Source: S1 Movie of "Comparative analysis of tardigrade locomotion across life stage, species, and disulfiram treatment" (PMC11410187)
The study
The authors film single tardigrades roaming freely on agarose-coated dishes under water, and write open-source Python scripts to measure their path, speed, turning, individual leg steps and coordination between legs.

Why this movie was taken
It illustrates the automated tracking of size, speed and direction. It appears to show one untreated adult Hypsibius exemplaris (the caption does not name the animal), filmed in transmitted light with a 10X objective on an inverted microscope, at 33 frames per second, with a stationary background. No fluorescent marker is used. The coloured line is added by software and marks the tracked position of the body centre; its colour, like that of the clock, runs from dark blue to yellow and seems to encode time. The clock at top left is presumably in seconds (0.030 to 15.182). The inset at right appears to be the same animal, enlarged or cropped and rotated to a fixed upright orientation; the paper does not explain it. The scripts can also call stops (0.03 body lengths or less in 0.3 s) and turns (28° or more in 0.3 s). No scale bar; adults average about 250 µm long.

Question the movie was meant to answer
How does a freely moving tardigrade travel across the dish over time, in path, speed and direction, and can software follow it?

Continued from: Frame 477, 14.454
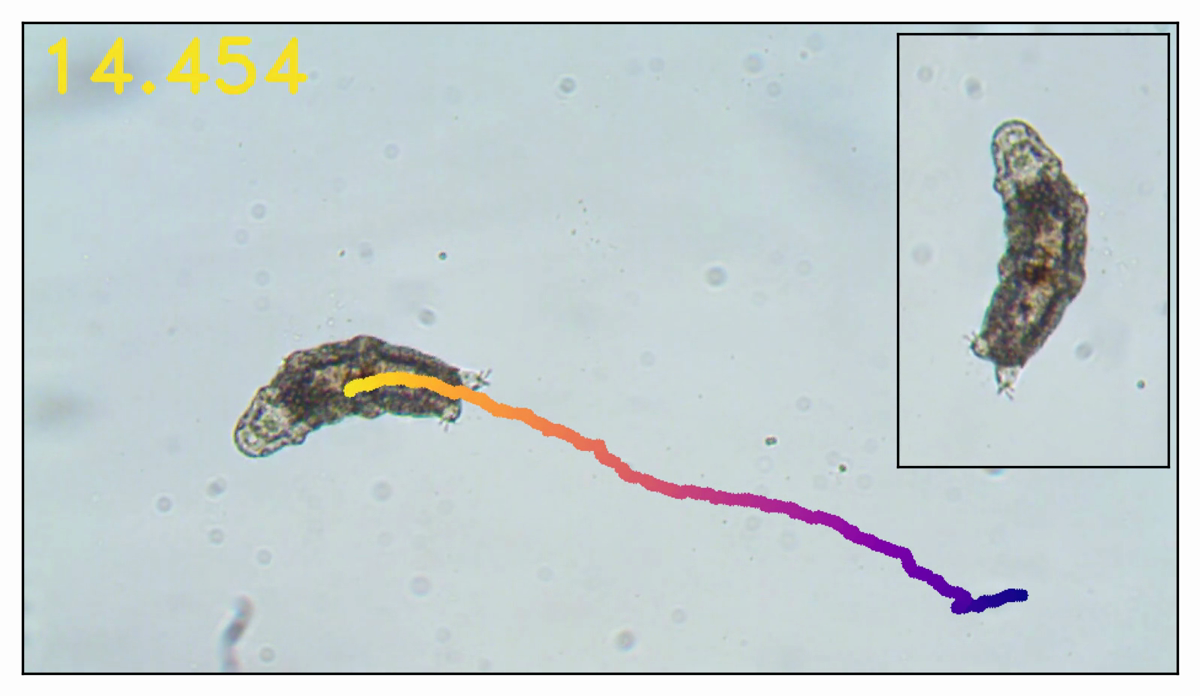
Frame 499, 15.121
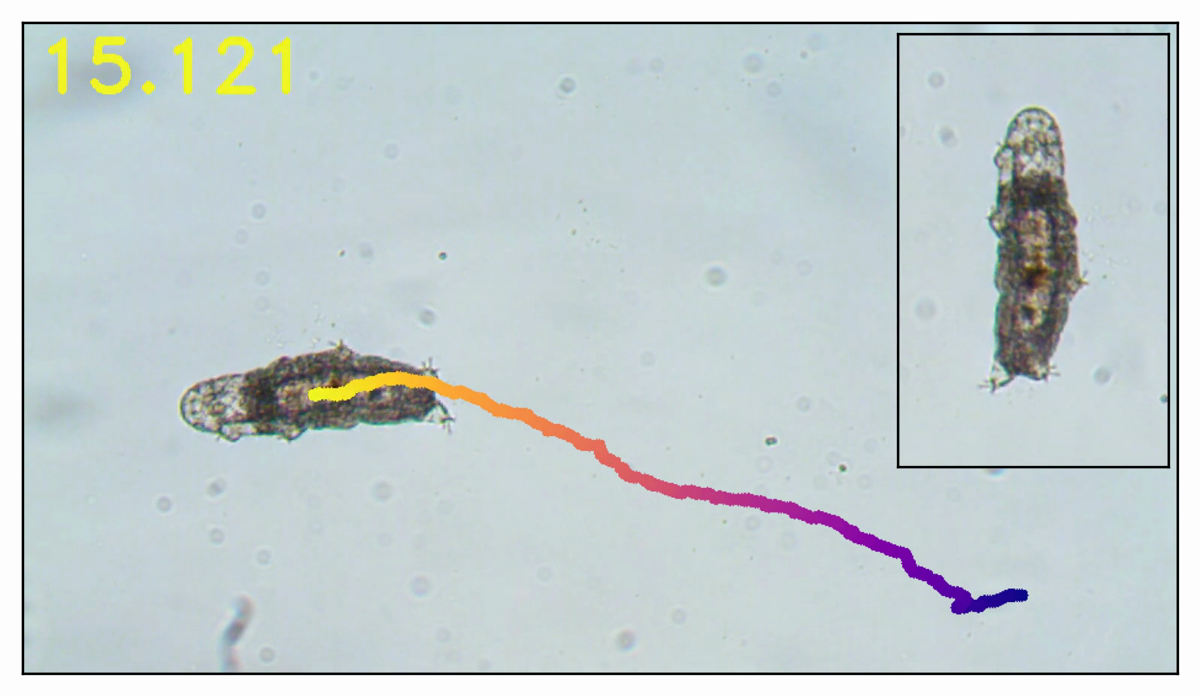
The tardigrade swings its head back to the right and straightens its trunk, so it keeps only part of the strong leftward reach. The head returns in two steps, from about 14.45 to 14.67 s and again from about 14.82 to 14.94 s. Body and path then line up roughly 20° left of the earlier track, which makes the change of course real but smaller than the bend first suggested. Left-side trunk muscles probably relax, with body fluid pressure and perhaps a right-side pull restoring the shape.

The body centre gains about an eighth of a body length, mostly from about 14.67 to 14.94 s. Straightening contributes, but the right hind leg is also drawn in at about 14.73 s, about 1.0 s after its last reset. The left hind claws stay almost in place, and that leg ends stretched behind.

Mid-body claws return to the right flank at about 14.64 s, just before that hind leg lets go, and stay nearly fixed; on the left flank others hold from about 14.88 s. Legs on both sides are thus probably planted, fitting the slow advance after the surge.

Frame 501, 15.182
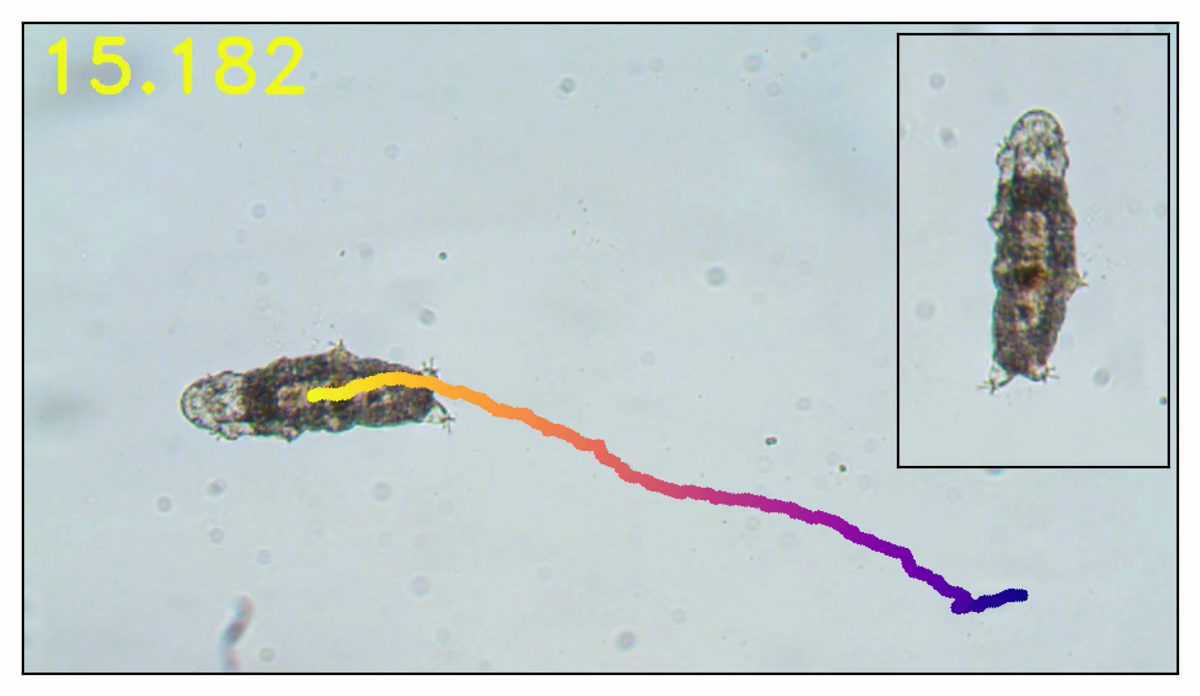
The tardigrade barely advances in these last 0.06 s, too short a time to call a stop. Both sets of hind claws and the mid-body claws on each flank stay in place, and the left hind leg is still stretched behind. The one clear change is at the front, where a small clawed leg emerges beside the head on the right, probably swinging forward for the next pull while the other visible legs hold.

Over the whole movie, the animal ends about 2.7 body lengths from its start, averaging nearly 0.2 body lengths per second. It made one sharp turn on the spot early on, then steered by bending its front end while its legs kept stepping, sometimes more slowly. Trunk muscles probably set direction while coupled ganglion circuits time the legs. The tracked path captures this pulsed, wandering course, although body straightening also shifts the tracked point. Hidden front legs leave the main source of pull inferred.

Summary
The tardigrade walks by anchoring and resetting clawed legs while trunk muscles bend a body kept taut by internal fluid. It crawled forward, then paused from about 1.2 s. From about 1.5 to 2.2 s it bent its head sharply right while its hind claws held their places. By 3.06 s it was walking on a course about 40° from its first, and by about 4 s its rear had fallen in line. From 4 to 6.5 s it advanced in pulses, each hind leg resetting about every 0.75 s, roughly half a cycle from its partner. Later it steered without a labelled stop: gently left (5–7 s), right (7.4–9.6 s), and more strongly left (12.8–14.5 s), before partly straightening by 15.1 s. Right- or left-side trunk muscles probably set each bend, while coupled ganglion circuits probably time the legs. Front legs were mostly hidden, so their pull is inferred.

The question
The tardigrade travels in pulses along a wandering path, ending about 2.7 body lengths from its start after 15.2 s, a net rate of nearly 0.2 body lengths per second. The movie answers clearly for path and heading: the track kinks at the early turn (3.061), then curves gently (7.061, 11.667, 15.182), and the tracked point stays on the animal throughout. Speed must be read from the track and clock, swinging between almost zero and about 0.5 body lengths per second, and trunk bending and straightening move the body centre without much walking (near 1.9, 3.4 and 9.45 s). The labels fade in and out over about 1 s, but their full-strength periods match the pause (Stop, 1.1–2.15 s) and the head swing (Turn, 1.85–2.4 s). Brief lulls of under 3% of a body length in 0.3 s, as at 7.6–8.0 s, carry no Stop label, so the rule must demand more than that or measure it differently. One animal cannot show typical behaviour.

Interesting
1. All 31 hind-leg resets timed after 0.4 s fall within about one frame (0.04 s) of a peak in body speed, and near-stalls come while both hind legs hold. The hind grip may briefly tether the rump. The timing is convincing, the cause uncertain: the frame rate cannot show which comes first, and mid-body legs also go out of sight, probably swinging, in the lulls near 12.4 and 13.5 s. In this species leg lift-off follows coordination rules between neighbours [PMC8427173], so one rhythm may drive both. Imaging all claws from below at a higher frame rate, then laser-ablating one hind leg, would test whether release permits each surge.

2. The hind-leg cycle lengthens from about 0.75 s in straight walking to 0.9–1.1 s around strong bends. A slow cycle is already under way before the head swings at 7.4 and 12.8 s, which hints that the stepping rhythm slows first, rather than the bend merely loading the legs. Confidence is moderate, from few cycles. Comparing cycle time with trunk curvature across many animals would test the order; varying substrate stiffness would probe load.

3. Some head reaches redirect the rear (8–9.6 s), while others largely reverse (11.06–11.67 s). Reaches may sample the surroundings before commitment. This is speculative. Scoring reaches near a food or chemical gradient could show whether cues predict which are followed.

